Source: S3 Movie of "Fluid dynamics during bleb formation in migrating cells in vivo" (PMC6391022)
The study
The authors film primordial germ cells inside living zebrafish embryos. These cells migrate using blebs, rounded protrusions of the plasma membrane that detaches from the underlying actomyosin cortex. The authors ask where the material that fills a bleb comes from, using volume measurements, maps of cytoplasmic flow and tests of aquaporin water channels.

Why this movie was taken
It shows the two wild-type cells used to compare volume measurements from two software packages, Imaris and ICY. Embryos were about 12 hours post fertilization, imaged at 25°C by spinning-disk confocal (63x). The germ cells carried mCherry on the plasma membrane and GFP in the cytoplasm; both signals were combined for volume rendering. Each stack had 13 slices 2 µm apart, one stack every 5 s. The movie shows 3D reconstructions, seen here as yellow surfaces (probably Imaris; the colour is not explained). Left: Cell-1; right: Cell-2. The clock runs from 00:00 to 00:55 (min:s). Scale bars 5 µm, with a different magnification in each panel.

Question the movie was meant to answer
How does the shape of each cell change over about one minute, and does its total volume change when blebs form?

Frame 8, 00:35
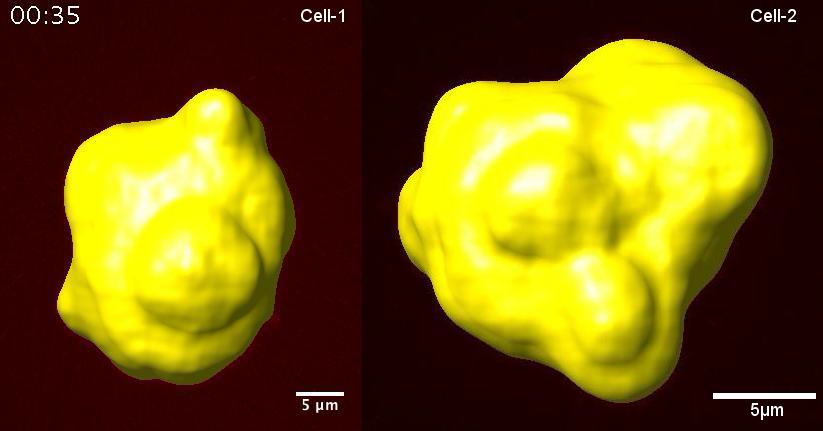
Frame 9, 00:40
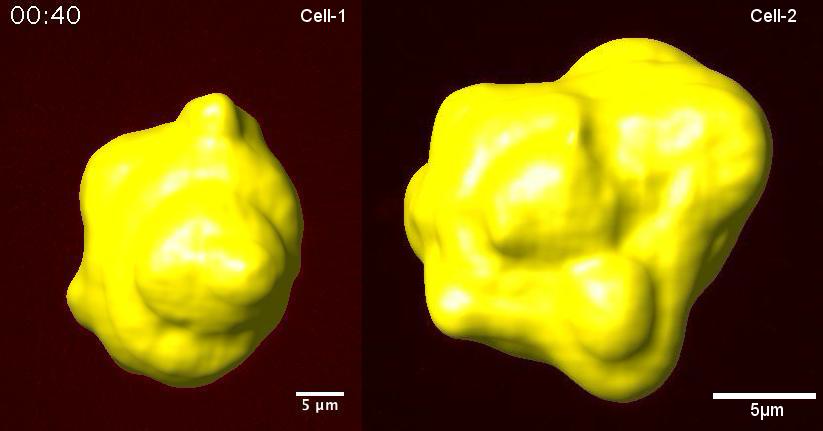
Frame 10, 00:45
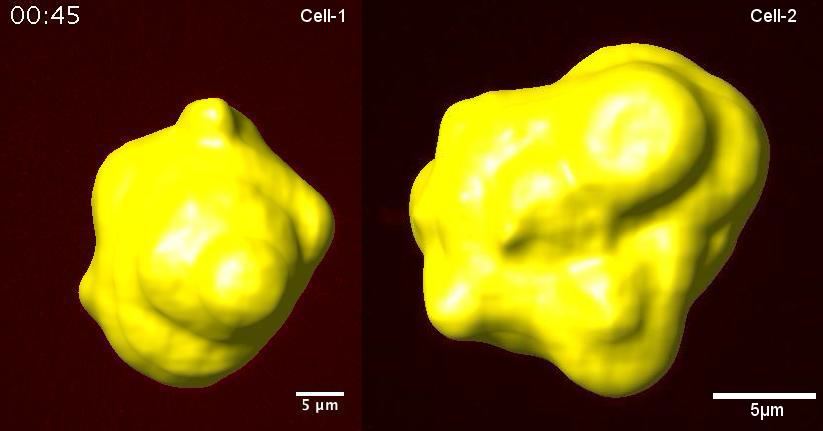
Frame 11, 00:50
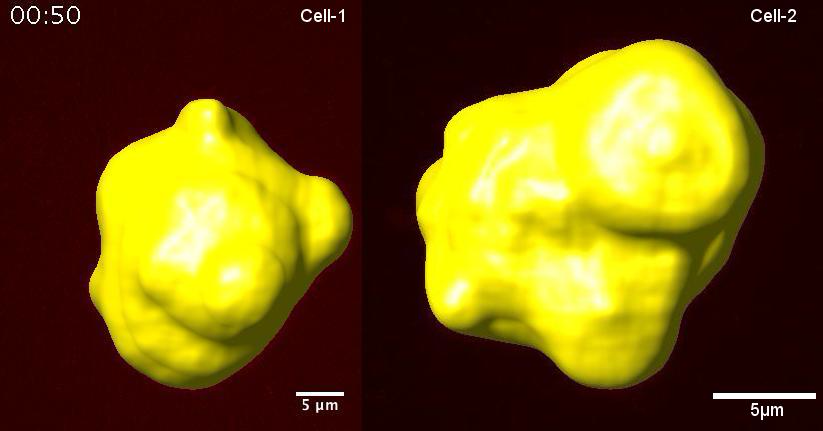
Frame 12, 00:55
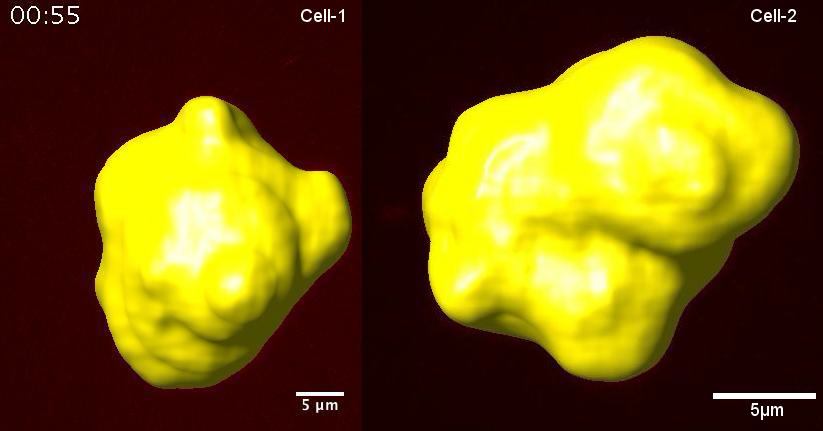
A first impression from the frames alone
Two separate bulges flatten in the same 5 s in which a distant bleb inflates. Seen: at 00:40 the body dome and far-side knob are distinct. By 00:45 the dome is a creased hollow and the knob has lost its cap, while a dome about 6 µm across has appeared on the main bleb. By 00:50 the knob has gone and the new bleb is larger. Inference: blebs may be coupled through shared cytoplasm, so that opening a low-resistance site drains older bulges, or contraction of the old bulges may drive the new one. Both bulges had already stopped growing or narrowed, so coincidence is possible. A change in axial position or in the surface threshold could also alter all viewer-facing relief in one frame, although the outline holds nearly steady.

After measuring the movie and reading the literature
Old bulges sometimes flatten as new bleb inflates
In one zebrafish germ cell, two older bulges flatten over 5-15 seconds while a new bleb inflates; the same is clear in only some other old-bleb and new-bleb pairs, and it mostly fits the paper's own finding that a bleb is filled by shrinking the rest of the cell.

Do older bulges on a germ cell empty into a new bleb? The claim needs regional volumes and a perturbation, and neither can be obtained from these rendered movies. What follows is timing only.

In Cell-2 (one event) the rendering supports part of the description. The new-bleb region was quiet for 15 s and then changed about ten-fold between 00:40 and 00:45. The lower knob, steady from 00:30, began to lose its cap in that interval and lost it by 00:50, while its side outline stayed. The dome had been narrowing from the start and faded over 15 s; part of it was hidden by the bleb, which abuts it. The outline was not steady: area fell by about 4% twice, with recession all round. The authors' plot of this cell shows ICY volume flat at the opening, which argues against a pure threshold change. The 2 µm slice spacing may exaggerate the abruptness (inference).

Other cells were then tested. In S4, an older lower lobe receded 1.45 µm while a new bleb burst out, and the rest of the body receded about 0.7-0.8 µm. This supports both a general contraction and some excess in the old lobe, though the lobe was already receding. In S6, with 2 s frames, an old bleb did not move when the next one opened; it receded later, uncorrelated with expansion (-0.01), although flow maps show material leaving that side in a later phase. In Cell-1, seen in S1, neither older bulge changed rate clearly with the front bleb after drift fitting. In Cell-2 itself, the main bleb did not react when the knob opened at 00:25: its shading change went 7.5, then 5.0. The count is 2 of 7 pairs clear, 1 weak, 4 without it, in 4 cells.

The source paper already states the principle: constant volume, with concomitant retraction of other parts of the cell (Figs 2 and 3). All its figures were viewed and none singles out older blebs. A published model already suggests bleb-induced blebbing, and reviews describe both shared and slowly equalising pressure.

I read this as an ordinary case of internal redistribution (about 60%), with old bulges taking part when they are already retracting. Preferential draining of old blebs is possible (about 15%): S4 and the knob favour it, S6 and Cell-1 do not. Raw slices with volumes per region, or cortex ablation with sub-second 3D imaging, would settle it.

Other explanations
1. Preferential draining of particular older bulges through shared pressure: about 15% (raised after S4). For: Cell-2 knob timing; S4 lobe at about twice the body rate; S6 flow from the older-bleb side at 22-30 s. Against: 4 of 7 pairs lack it; S6 opening at 14-18 s; the S4 lobe was already receding (-0.59, -0.07, -1.09 µm) before the main opening, although a smaller bleb was growing at -1.09.
2. Coincidence of independent retractions: about 15%. For: Cell-1's top knob recedes 0.4-0.5 µm per frame whether or not the front bleb is inflating (-0.50, -0.39, -0.47 before; -0.41, -0.54, -0.21 during). Against: body recession begins with the opening in both Cell-2 and S4.
3. Old-bulge contraction triggers the new bleb: about 5%. For: proposed by a model. Against: 5 s sampling cannot order events; no sign that collapse comes first in Cell-2.
4. Reconstruction (2 µm slices, axial shift, threshold): about 5% as sole cause, probably contributes to abruptness. For: slice spacing, terrace-like rings. Against: ICY volume flat; lower-left bulge keeps its relief.

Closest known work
Nearest: PMC6391022 (source, opened): same cells, same principle of constant volume with retraction elsewhere. Left as new: only that older blebs are among the retracting parts in some events, perhaps faster than the body.
PMC4632591 (passages read): constant-volume model of one axisymmetric bleb; pressure falls on expansion and rises on retraction, suggesting 'bleb-induced blebbing'; notes that multiple blebs are observed to expand and contract simultaneously. Same idea, no measurement of neighbours.
PMC9337749 (passages read): review; inflation with rear retraction, and individual blebs smaller when consecutive blebs form, citing Tinevez 2009 and Maugis 2010.
PMC3989058 (passages read): review; M2 cells where interference in one part does not affect blebbing elsewhere, other cell types differing.
PMC7817837 (abstract only): cytoplasm differs in expanding and retracting blebs; no coupling.

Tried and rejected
Area gain against loss per interval: r=0.44 (Cell-2) and 0.47 (Cell-1), in favour of coupling, but drift alone can give this over 11 intervals; not used. S6 whole-outline expansion against retraction: r=-0.27, against coupling; movement and halo affect it. S6 mask lies slightly outside the membrane and follows arrows in places, so only the old-bleb sector is used. Fixed-centre S4 rates (-0.40, -0.26, -0.44, then -1.57) made the lobe look about four-fold accelerated; drift fitting gave -0.59, -0.07, -1.09, then -1.45, so the step is smaller. Fixed-centre Cell-1 upper-left retraction peaked with the front bleb (-1.42) but fell to -0.36, -0.58, -0.62, -0.33, -0.17 after drift fitting and began before it. No region volumes from shading: green saturates over 42-52% of the surface. Tinevez 2009, Charras 2005 and Sedzinski 2011 were not read directly.

